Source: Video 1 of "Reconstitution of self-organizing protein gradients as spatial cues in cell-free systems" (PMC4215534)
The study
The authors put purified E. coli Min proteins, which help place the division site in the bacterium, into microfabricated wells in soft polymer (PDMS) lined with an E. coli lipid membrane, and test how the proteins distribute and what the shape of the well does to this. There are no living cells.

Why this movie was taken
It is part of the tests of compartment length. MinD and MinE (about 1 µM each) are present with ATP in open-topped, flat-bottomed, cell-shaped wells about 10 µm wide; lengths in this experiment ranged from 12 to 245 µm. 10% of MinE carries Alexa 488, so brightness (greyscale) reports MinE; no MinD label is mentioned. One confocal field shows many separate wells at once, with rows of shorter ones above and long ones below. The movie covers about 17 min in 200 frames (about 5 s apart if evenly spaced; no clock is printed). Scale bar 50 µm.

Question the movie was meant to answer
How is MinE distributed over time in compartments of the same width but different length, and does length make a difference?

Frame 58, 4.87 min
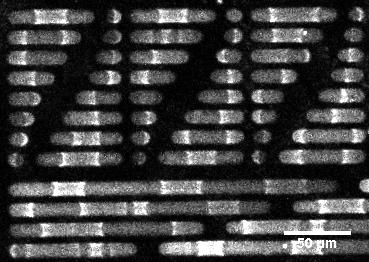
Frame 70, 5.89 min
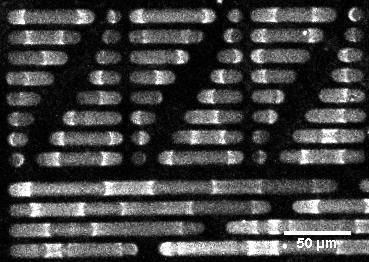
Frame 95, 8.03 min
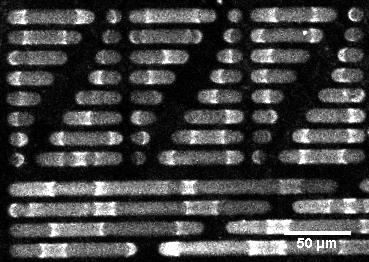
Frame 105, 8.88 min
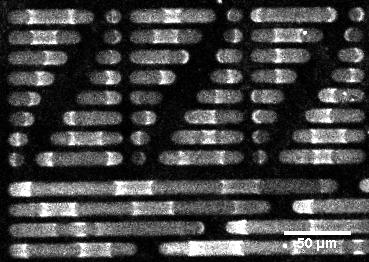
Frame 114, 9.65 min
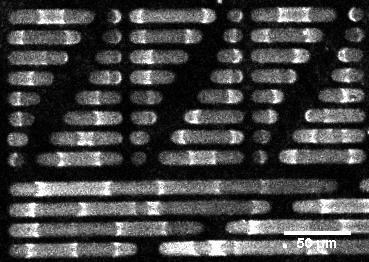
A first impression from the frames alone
Half-wave number falls from six to five to probably four, each time by merger of a delayed domain with its neighbour. Seen: six half-waves at 1.96 min become five near 5.8 min. A second merger near 15.2 min leaves a pattern that fits four by 17.0 min. Before each loss the handover lag along the well grew and one refilling domain failed to form a sharp near border; it then joined the neighbouring domain. Losses were seen but no gains. This looks like a one-way phase-slip route by which an oscillating protein pattern coarsens (half-waves about 33, then 39, then about 49 µm). Inference: the preferred spacing grows as the reaction slows, and a growing lag predicts the slip.

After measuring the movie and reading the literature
Some long protein wells lose oscillation domains
In one movie of a slowing Min protein oscillation, domains fused with their neighbours in two of three fully visible wells longer than 100 µm (and apparently in two more wells cut by the frame edge); no gain of a domain was seen, and the cause is untested.

The tests that would establish cause could not be run: no other movie has long narrow wells, and nothing was varied in this one. The evidence is one field.

In the long wells MinE sits in bands that swap places, a standing oscillation. The reader said the 195 µm well loses bands with time. The kymograph shows this: six half-waves spaced 30-35 µm early, five after frame ~84. In each loss a border of a refilling domain stays put and dim (0.0 µm/frame, brightness 1.2) where normal borders advance at 0.6-1.4 µm/frame (about 1.5); the opposite border then runs through into the neighbour. A second fusion follows near frame 183. The end state fits four half-waves but was not recorded for a full cycle, and its right end is already sweeping one way.

Losses occur in 2 of 3 fully visible wells over 100 µm: this one and the 246 µm well. Two wells cut by the frame also show fusion, but domains could leave the view there. The 145 µm well, spaced 43-51 µm, loses none; nor do 31 of 31 wells of 22-95 µm. No gain was seen.

The proposed trigger holds in 1 of 4 wells with losses. In the 195 µm well lag rose before loss 1 (p 0.10), reset to 1.5 frames per 100 µm, then climbed to 8.6. In the other three it showed no overall rise, and in the 246 µm well it fell to zero before the loss. Widening of left-hand gaps came first in those three, but not clearly in the 195 µm well, whose gaps were even just before loss 1. So neither precursor is shared by all.

Slowing, reported by the authors and blamed on evaporation, is seen in most wells. It is not sufficient: 64 and 95 µm wells slow at ~32 µm spacing without loss. The wells with losses are dimmer at the right (0.50-0.69), but the 145 µm well is nearly as uneven (0.71) with no loss, and length is confounded.

A strong rival for the late stage is conversion to a travelling wave: two wells end with one-way fronts, and such conversion is known in droplets (PMC9177070).

The paper plots modes against length, mentions switching between one and two half-waves in shorter wells, and shows slowing; band loss in long wells was not found in what I read. Wavenumber change in oscillating patterns is known in theory. I class this as a real, apparently unreported case of a known kind, cause open.

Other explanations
1. Growing lag is the general trigger (first reader). For: 1 of 4 wells with losses (the 195 µm well), with reset after loss 1; only the second rise is statistically clear. Against: no overall rise in 3 of 4: 246 µm (rho -0.18; slopes 0.2, 0.0, -1.4 before its loss), cropped 107 µm (-0.32), cropped 158 µm (0.16, though it rose to 4.2 by frame 88 before falling). Generations at or after fusion were left out of these tests: frame 144 (-1.4) in the 246; 97 (-1.5) and 116 (7.8) in the 107; 158 (0.1) in the 158. About 15% as a general rule.
2. Conversion of the standing oscillation to a one-way sweep. For: late one-way fronts in the cropped 107 µm well (from about frame 97) and right end of the 246 µm well (2.78 µm/frame, frames 168-195), and a late sweep in the 195 µm well; standing-to-travelling change is known at ~1 µM MinD and MinE in droplets (PMC9177070). Against: after loss 1 the well kept five half-waves for about three cycles. About 40% for the late endpoints.
3. Chance switching between coexisting modes. For: wells start with spacings of 30-48 µm. Against: three losses in fully visible wells (195: 2; 246: 1 or more) plus about three in cropped wells, and no gain; all share one field and are not independent. About 20%.
4. Drift, bleaching or splicing. Against: neighbouring wells stay regular, brightness steady. Under 3%.

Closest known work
Nearest: PMC9177070 (opened, passages). In droplets with 1 µM MinE about 70% of standing Min waves turn into travelling waves after about four oscillations. Same: spontaneous mode change at similar concentrations. Differs: spherical droplets. Left as new: fewer half-waves in a long fixed-length well, by a stalled border and fusion.
- PMC4923923 (opened, passages): in shaped E. coli, transitions between coexisting Min patterns are rare and patterns persist through growth; models include attachment gradients. Differs: living cells; no fixed-length loss series in the passages read.
- PMC6677724 (opened, passages): theory of oscillating patterns that change effective wavenumber by a generalised Eckhaus instability. Same kind of event; no Min data.
- PMC5473585 (opened, passages): mode switching within one PDMS microcompartment noted in a supplementary table legend; no long-well loss in the passages read.
- PMC5217063 (opened, passages): oscillations, spirals and waves by chamber geometry.
- PMC9883515 (not opened, abstract): bulk flow directs Min waves.

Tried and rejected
- Raw drop times per position gave mixed periods near nodes; replaced by handover tips linked along x. Some tips are false (double detections in the 95 µm well and the 246 µm well), so late counts and all fusions were read against the kymographs by eye.
- Lag as general predictor: failed in 3 of 4 wells with losses.
- Slowing alone: not sufficient, since shorter wells slow without loss.
- Early period rises with spacing across six long wells (r 0.94; values grouped by me). Description only.
- Mode projection on 31 wells of 22-95 µm: dominant mode (1, 2 or 3) constant in every 40-frame window; briefer switches would be missed.
- Bleaching and repeated frames rejected.
- First script failed on a syntax error.
- Not run, and needed for cause: replicate fields, longer record, even filling, controlled evaporation or ATP.

